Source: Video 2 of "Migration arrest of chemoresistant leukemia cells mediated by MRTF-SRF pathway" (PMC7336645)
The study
The authors inject C1498 mouse acute myeloid leukemia (AML) cells into the bloodstream of wild-type C57BL/6J mice, treat some mice with the chemotherapy drug cytarabine, and film the leukemia cells in the skull bone marrow of the living animals by two-photon microscopy.

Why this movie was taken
It compares AML cells with and without chemotherapy, and at two times after it. Mice received PBS or high-dose cytarabine on days 19 and 20 after cell injection. Three panels, labelled in the frames: left, untreated, day 21; middle, cytarabine-treated, day 21; right, cytarabine-treated, day 28. Green, AML cells expressing EGFP; red, blood vessels (injected isolectin, Alexa Fluor 594); blue, bone tissue (second harmonic generation, no dye). The images appear to be maximum-intensity projections, as in the matching figure. The printed clock runs from 0 to 120 min. Scale bar 50 µm.

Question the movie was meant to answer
How do the AML cells behave in the marrow, in movement and in shape, and does this differ among the three conditions?

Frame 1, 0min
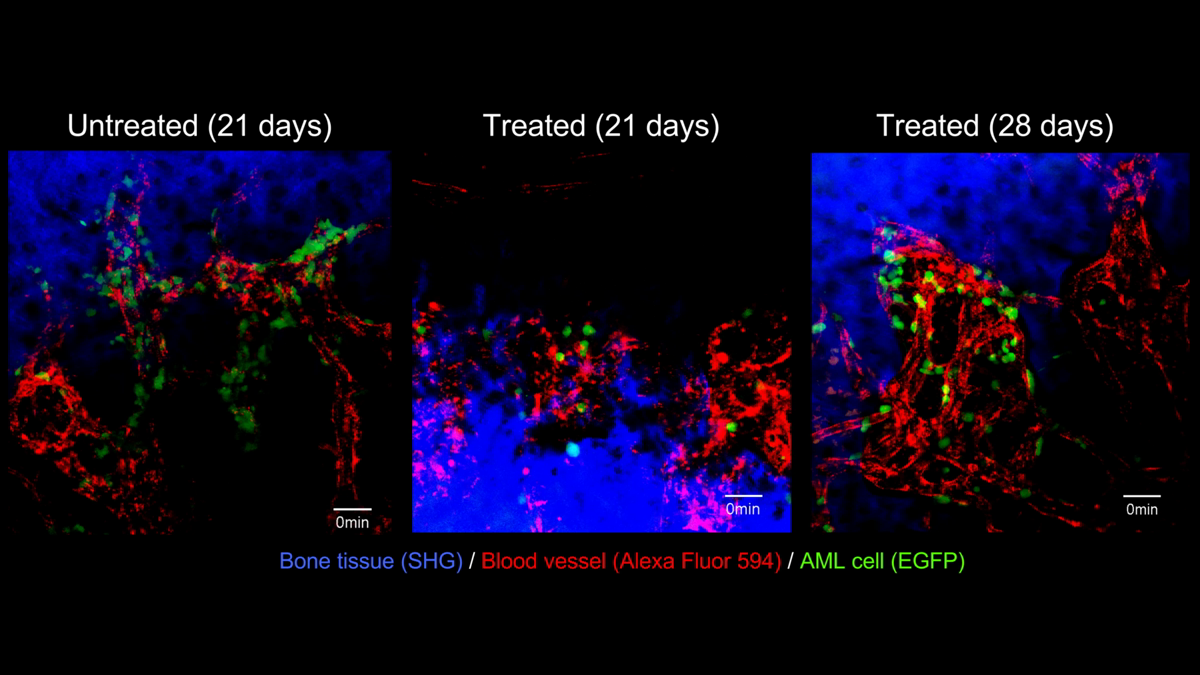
Leukemia cells here occupy the skull marrow, a soft tissue held in cavities of collagen-rich bone and threaded by thin-walled sinusoids. In normal marrow, these vessels and stromal cells supply chemokines and adhesion sites, such as CXCL12 and VCAM-1, that retain blood-forming cells and regulate their traffic; AML cells are known to exploit the same cues. Cytarabine is incorporated into replicating DNA and kills mainly cells in S phase, so slowly cycling cells can survive. The movie asks whether survivors crawl and change shape differently one day after the last dose, and again eight days after it.

At the start, untreated AML cells crowd the marrow spaces in near-continuous cords along the vessels, many with irregular outlines. One day after treatment only scattered, mostly rounded EGFP-positive cells remain, consistent with drug killing. The isolectin signal is also patchy there, perhaps from sinusoid injury or uptake by phagocytes. By day 28 AML cells are more numerous in this field, singly and in small clusters beside well-outlined vessels, which suggests regrowth or reseeding. These are separate fields, so differences in number may partly reflect local patchiness, and projection cannot place a cell inside or outside a vessel. Motility cannot yet be judged.

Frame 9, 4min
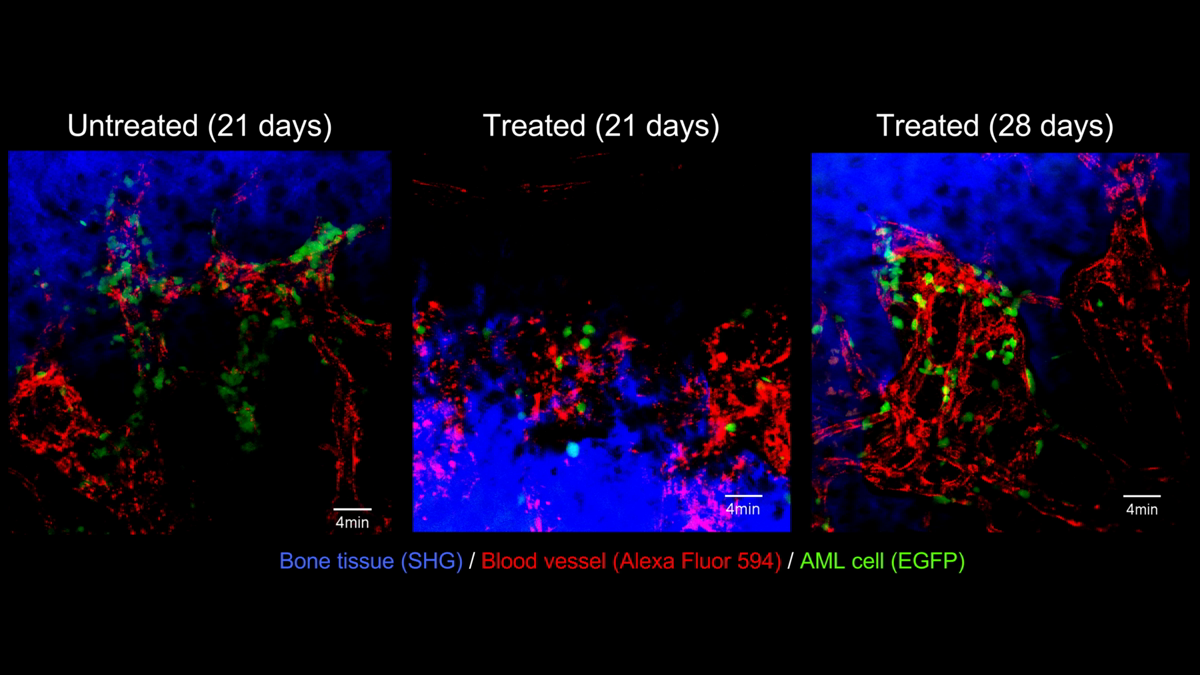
Untreated AML cells are already remodelling their outlines while the cord they form stays in place. Where the cords meet beside the vessel, neighbouring cells change contour and spacing within minutes, and a small EGFP-positive profile appears next to a thin vessel segment where none was clear before. The surrounding bone cavities hold still, so tissue drift does not explain this. Such quick changes fit an amoeboid cell, whose actin cortex pushes and contracts against neighbours and matrix; actin itself is not labelled. The new profile could be a cell crawling in or one rising into the imaged depth.

One day after cytarabine, most survivors keep their positions and rounded shapes. In the day-28 field, cells shift slightly beside the vessels, but the main clusters persist. Four minutes allows a slow leukocyte only about a cell diameter of travel, so near-stillness here does not yet show that treated cells are immobile.

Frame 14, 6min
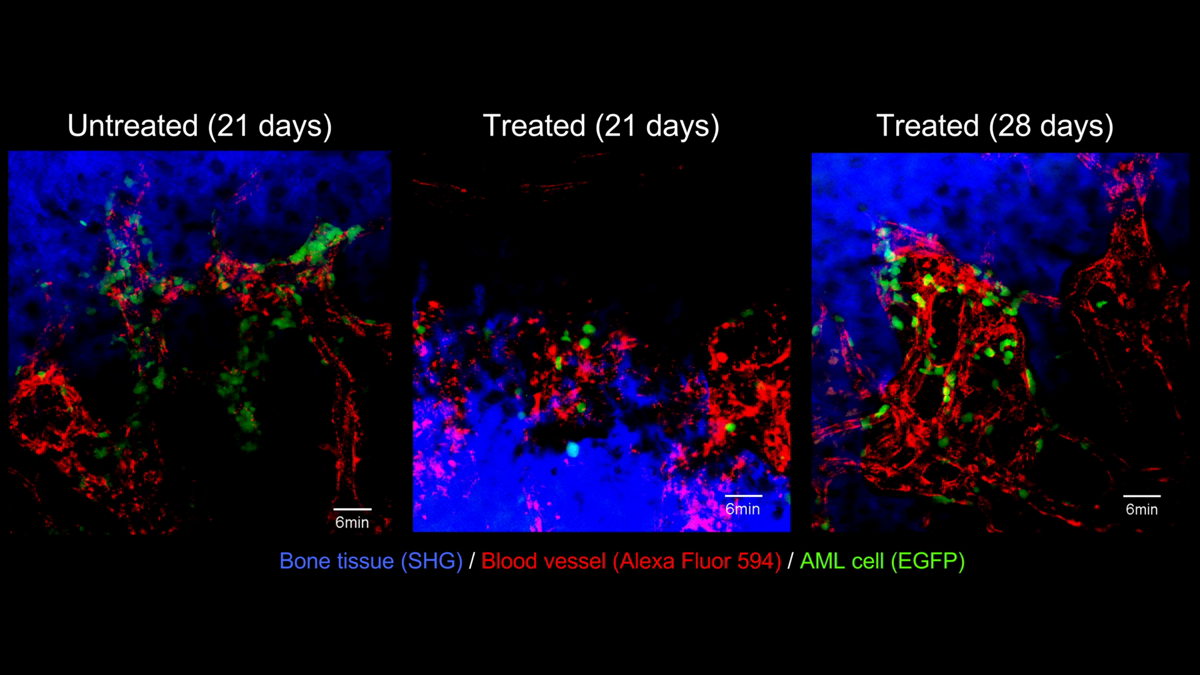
Untreated AML cells keep reshaping and jostling within a cord whose overall position holds. Where the cord branches, the cells regroup and their borders shift within two minutes, and just below, one cell beside the vessel becomes thinner and more ragged. The neighbouring bone cavities stay put, so this is local cell activity, probably cortical contraction and short protrusions that probe surrounding cells and matrix. No cell travels clearly beyond its own neighbourhood, so shape change and sustained migration remain separate questions.

One day after cytarabine, the few remaining cells hold almost the same positions and rounded outlines, including the bright cell against bone. In the day-28 field, a tight group beside the vessel changes its spacing, and a lone cell in the adjacent marrow space flattens from a rounder profile. This hints that shape dynamics are present again by then. The vessel signal there also strengthens, so a slight focus change may contribute.

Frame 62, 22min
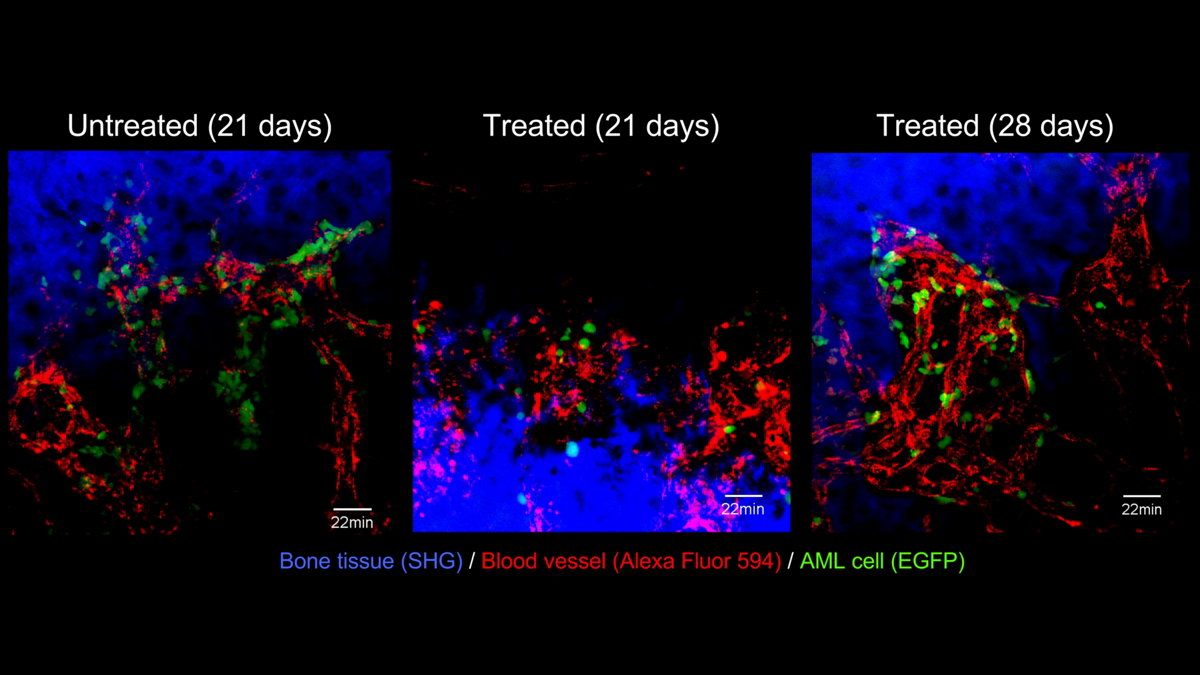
Over these 16 minutes, untreated AML cells exchange positions within cords that remain anchored along the vessels. In the upper arm of the branching cord, a continuous row of cells breaks into separate groups. Just below the junction, cells stretch into irregular, elongated forms midway through, then look more compact by 22 min. At the far vessel, a blocky mass spreads along the vessel wall. Bone cavities stay fixed, so this looks like amoeboid crawling and contraction in a crowded space, probably guided by vessel and stromal contacts. Turnover of neighbours makes single-cell tracks uncertain.

One day after cytarabine, the round survivors keep their places and outlines, shifting by no more than a few micrometres, but two cells near the vessels behave differently. A small irregular cell keeps changing shape almost on the spot. Its neighbour beside the vessel narrows into two pieces at about 20 min and has lost nearly half its EGFP signal by 22 min, perhaps a drug-damaged cell breaking up, or one slipping out of depth. Stillness is therefore the rule here, not universal.

By day 28, AML cells regroup beside and between the vessels, and the rounded cluster near the marrow edge loosens. The bone and the overall vessel layout hold still meanwhile, so this supports renewed motility.

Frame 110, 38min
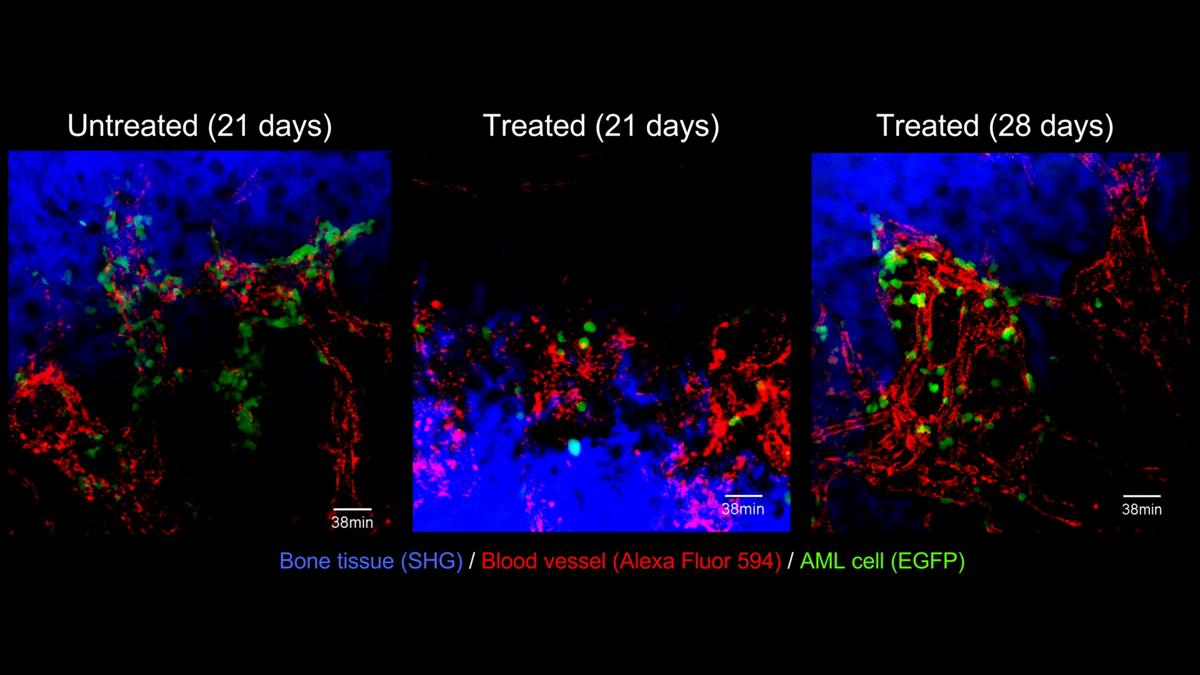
Eight days after cytarabine, AML cells are crawling and regrouping around vessels that largely keep their layout, which strengthens the case for recovered motility. Beside the vessel on the side of the marrow space nearer the neighbouring vessel network, scattered, partly elongated cells gather by about 30 min into a bright clump, which is then more compact. Meanwhile, the tight cluster on the opposite vessel shrinks to fewer visible cells, and a group lower down loosens. Such assembly and dispersal fit amoeboid cells making short-lived contacts with one another, endothelium and stroma. Local chemokine or adhesion cues probably guide them, though random encounters could also do this.

Untreated cells move into new ground within their persistent cords: the arm within bone fills with roughly twice as much EGFP-positive area by about 36 min, and the group on the bridge to the neighbouring vessels grows until about 32 min. Crawling along the channel probably explains this, although the bone signal brightens slowly too, so some cells may have come into depth.

One day after treatment, the bright cell against bone and the main rounded survivors barely move. Within the denser vessel area to their side, however, a formerly round survivor stretches from about 34 min and shifts by several micrometres, and the vessel-side cell that had broken in two keeps fading. Some survivors can still deform, then, while others may be dying; viability remains untested.

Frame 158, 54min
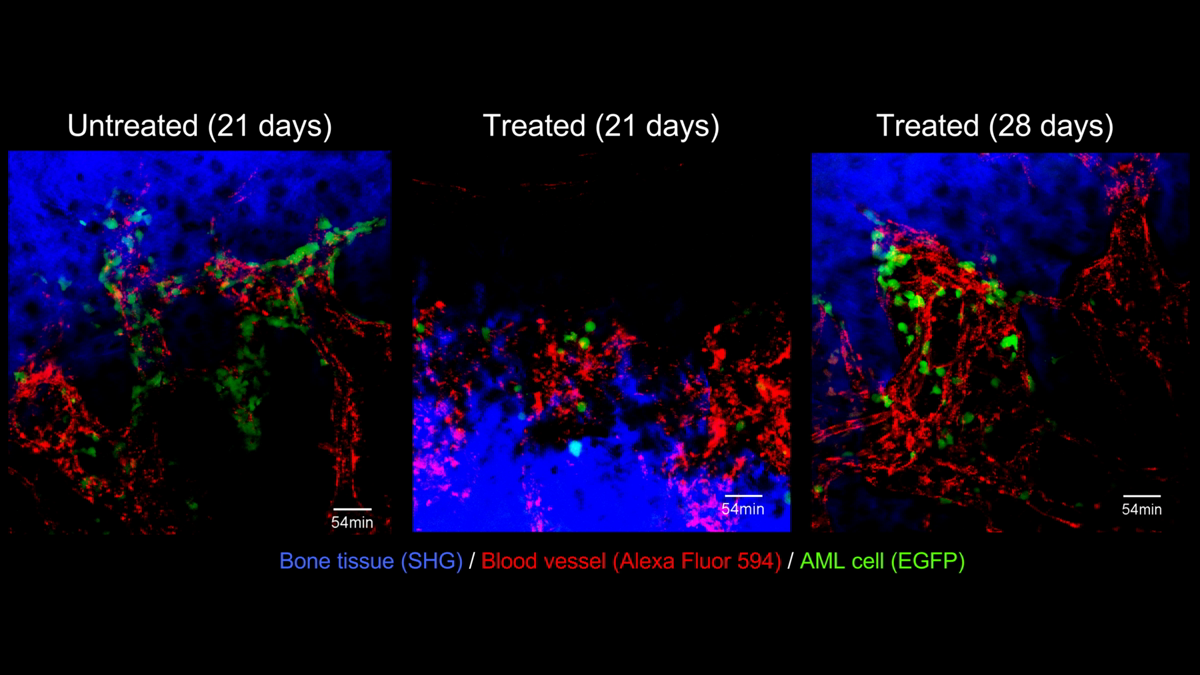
Untreated AML cells keep rearranging along the marrow channel. In the arm that penetrates the bone, stretched cells round up into bulkier ones from about 46 min without much change in the area they fill, and more EGFP-positive cells appear just below them by 54 min. The group on the bridge to the neighbouring vessel plexus becomes smaller early on, then persists as a compact knot. Bone cavities hold still, so crawling and contraction in a confined space probably explain this, although depth changes could contribute and individual paths are lost in the crowd.

Eight days after cytarabine, the AML clump beside the far vessel never disperses but is remodelled: it opens into lobes at about 44-46 min, roughly doubles in area by 50 min as cells join or spread, and persists as a bright, irregular mass. Continued gathering there suggests favourable adhesion or chemokine cues, still a guess.

One day after treatment, the bone-side cell remains fixed, but the small irregular cell near the vessels starts crawling toward the rounded pair after about 44 min. The stretched survivor in the denser vessel area rounds up again and dims. "Arrest" is therefore too strong for every survivor.

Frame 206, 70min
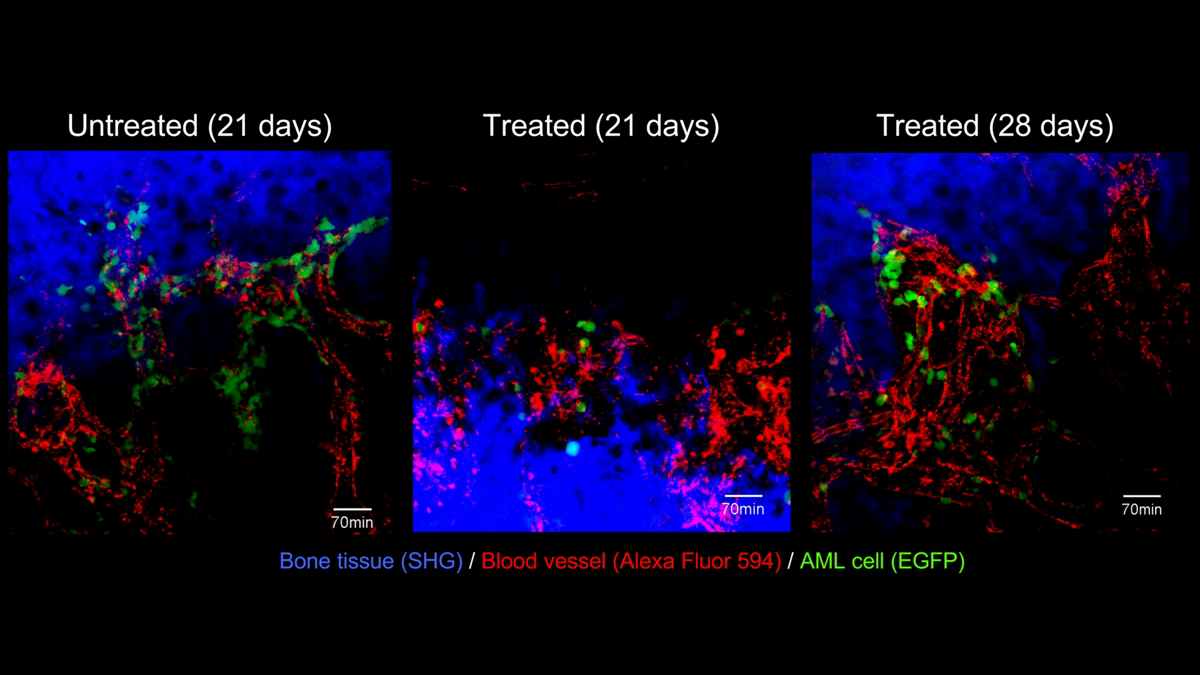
Eight days after cytarabine, AML cells show both movement and retention within the same marrow space. The bright clump beside the far vessel changes outline through 58 min, is much smaller by 62 min, and ends as a small remnant. It was therefore transient, which weakens my suggestion of a specially favourable site there. The cluster at the bone edge stays bright and grows tighter, so general dimming does not explain the loss; departure or local movement out of depth is more likely. In the space between, two neighbouring profiles give way to one elongated cell by 62 min, perhaps a cell polarising to crawl, although overlap or fusion of outlines in projection is possible.

Untreated cells keep changing outlines within their cords, and the upper cord becomes more beaded.

One day after treatment, one survivor clearly migrates. The small irregular cell near the vessels crosses about 20 µm, more than its own diameter, and by 64 min it touches the upper round cell of the pair and stays there. A leukemia cell can thus keep a working motile machinery a day after the drug. The dimming survivor in the denser vessel area fades almost completely by 70 min, through loss of the cell or of depth. The bone-side survivor and the other round cells still hold their places.

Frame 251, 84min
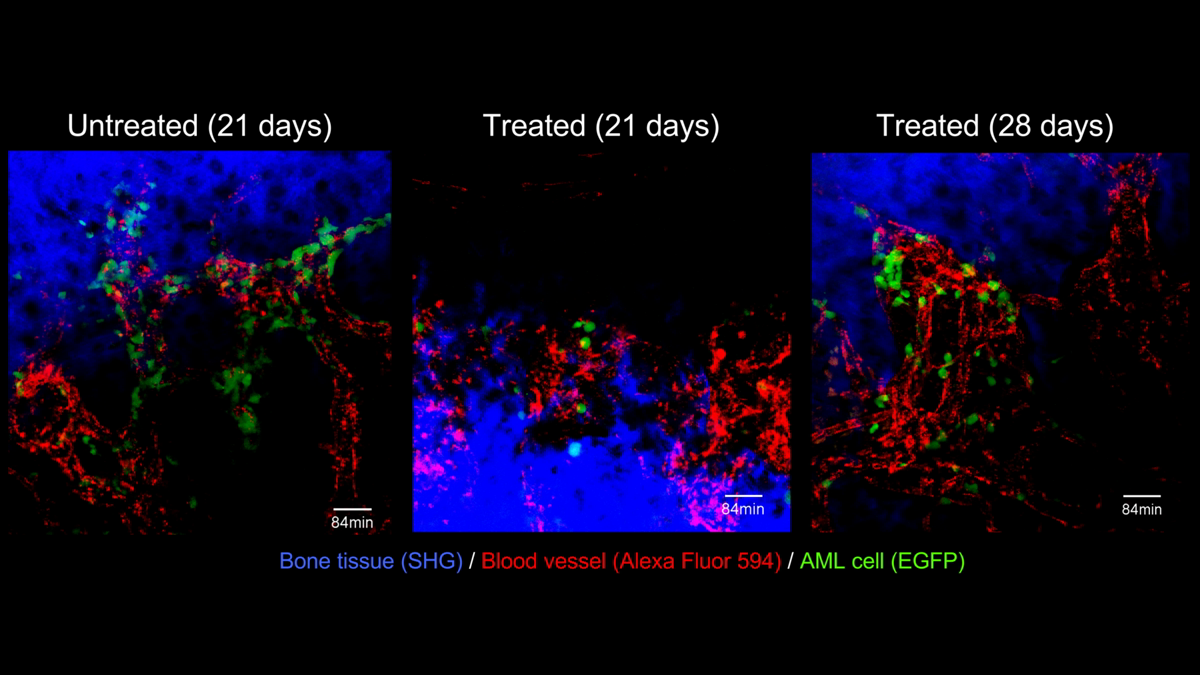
Eight days after cytarabine, AML cells again combine local retention with exchange along the marrow edges. At the bone edge, the cells of the bright cluster lose their separate rounded outlines and pack into one irregular mass by 84 min, while the satellite cells beneath it become fewer. That fits crawling inward and tighter cell-cell contact, though projection overlap could also merge outlines. Across the space, AML cells extend from about 76 min into a string down the far margin, but they stop just short of the place where the clump had been. The clump's last remnant fades by about 74 min and that site stays empty, so cells continue to use this margin without returning to the same spot. The elongated cell between the vessels shortens into a small profile, so its presumed polarity was brief, or it moved out of depth.

Untreated cells reshape within persistent cords, and more of the arm within bone becomes filled. One day after treatment, the bone-side survivor stays put. Near the vessels, the small cell that crawled up to the round survivor remains in contact and changes shape against it, so the broad profile that separates into two is a pair of neighbours rather than a division. The other survivors hardly travel.

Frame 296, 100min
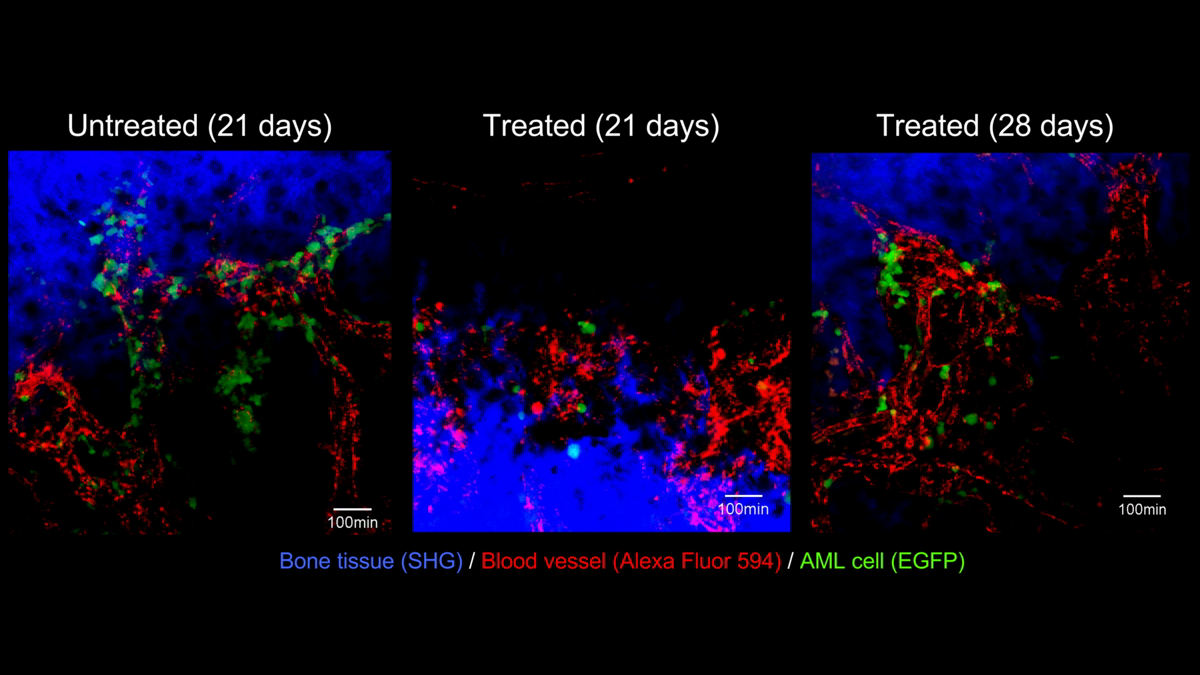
Eight days after cytarabine, AML cells in the bone-edge cluster slide along the marrow margin while staying in contact. The broad mass narrows and lengthens, and by 100 min the cells beneath it form an almost continuous column with it. This suggests the compaction at 84 min was one phase of continuing rearrangement. Between the vessels, two neighbouring cells stretch by about 90 min, then gather into a bright, compact profile at a thin vessel branch, as expected if amoeboid cells alternate extension and contraction. A further cell comes into view beside a thin vessel at about 90-92 min and is edging through the space by 100 min. The string on the far margin becomes fainter; bone and vessel signals have been dimming in step here, so loss of depth or clarity could contribute.

Untreated cells regroup into blockier clumps at the cord junction without abandoning the cord.

One day after treatment, the lower round cell of the vessel-side pair disappears between 94 and 98 min after holding its place since the start. The upper cell and its small companion remain unchanged, so no general focus shift explains this: the cell may have detached into a vessel, been destroyed, or dropped locally out of depth. Farther down, an isolectin-positive structure present from the start rounds up by about 92 min, possibly a macrophage, which isolectin can also label, or reshaped vessel debris; no engulfment is visible.

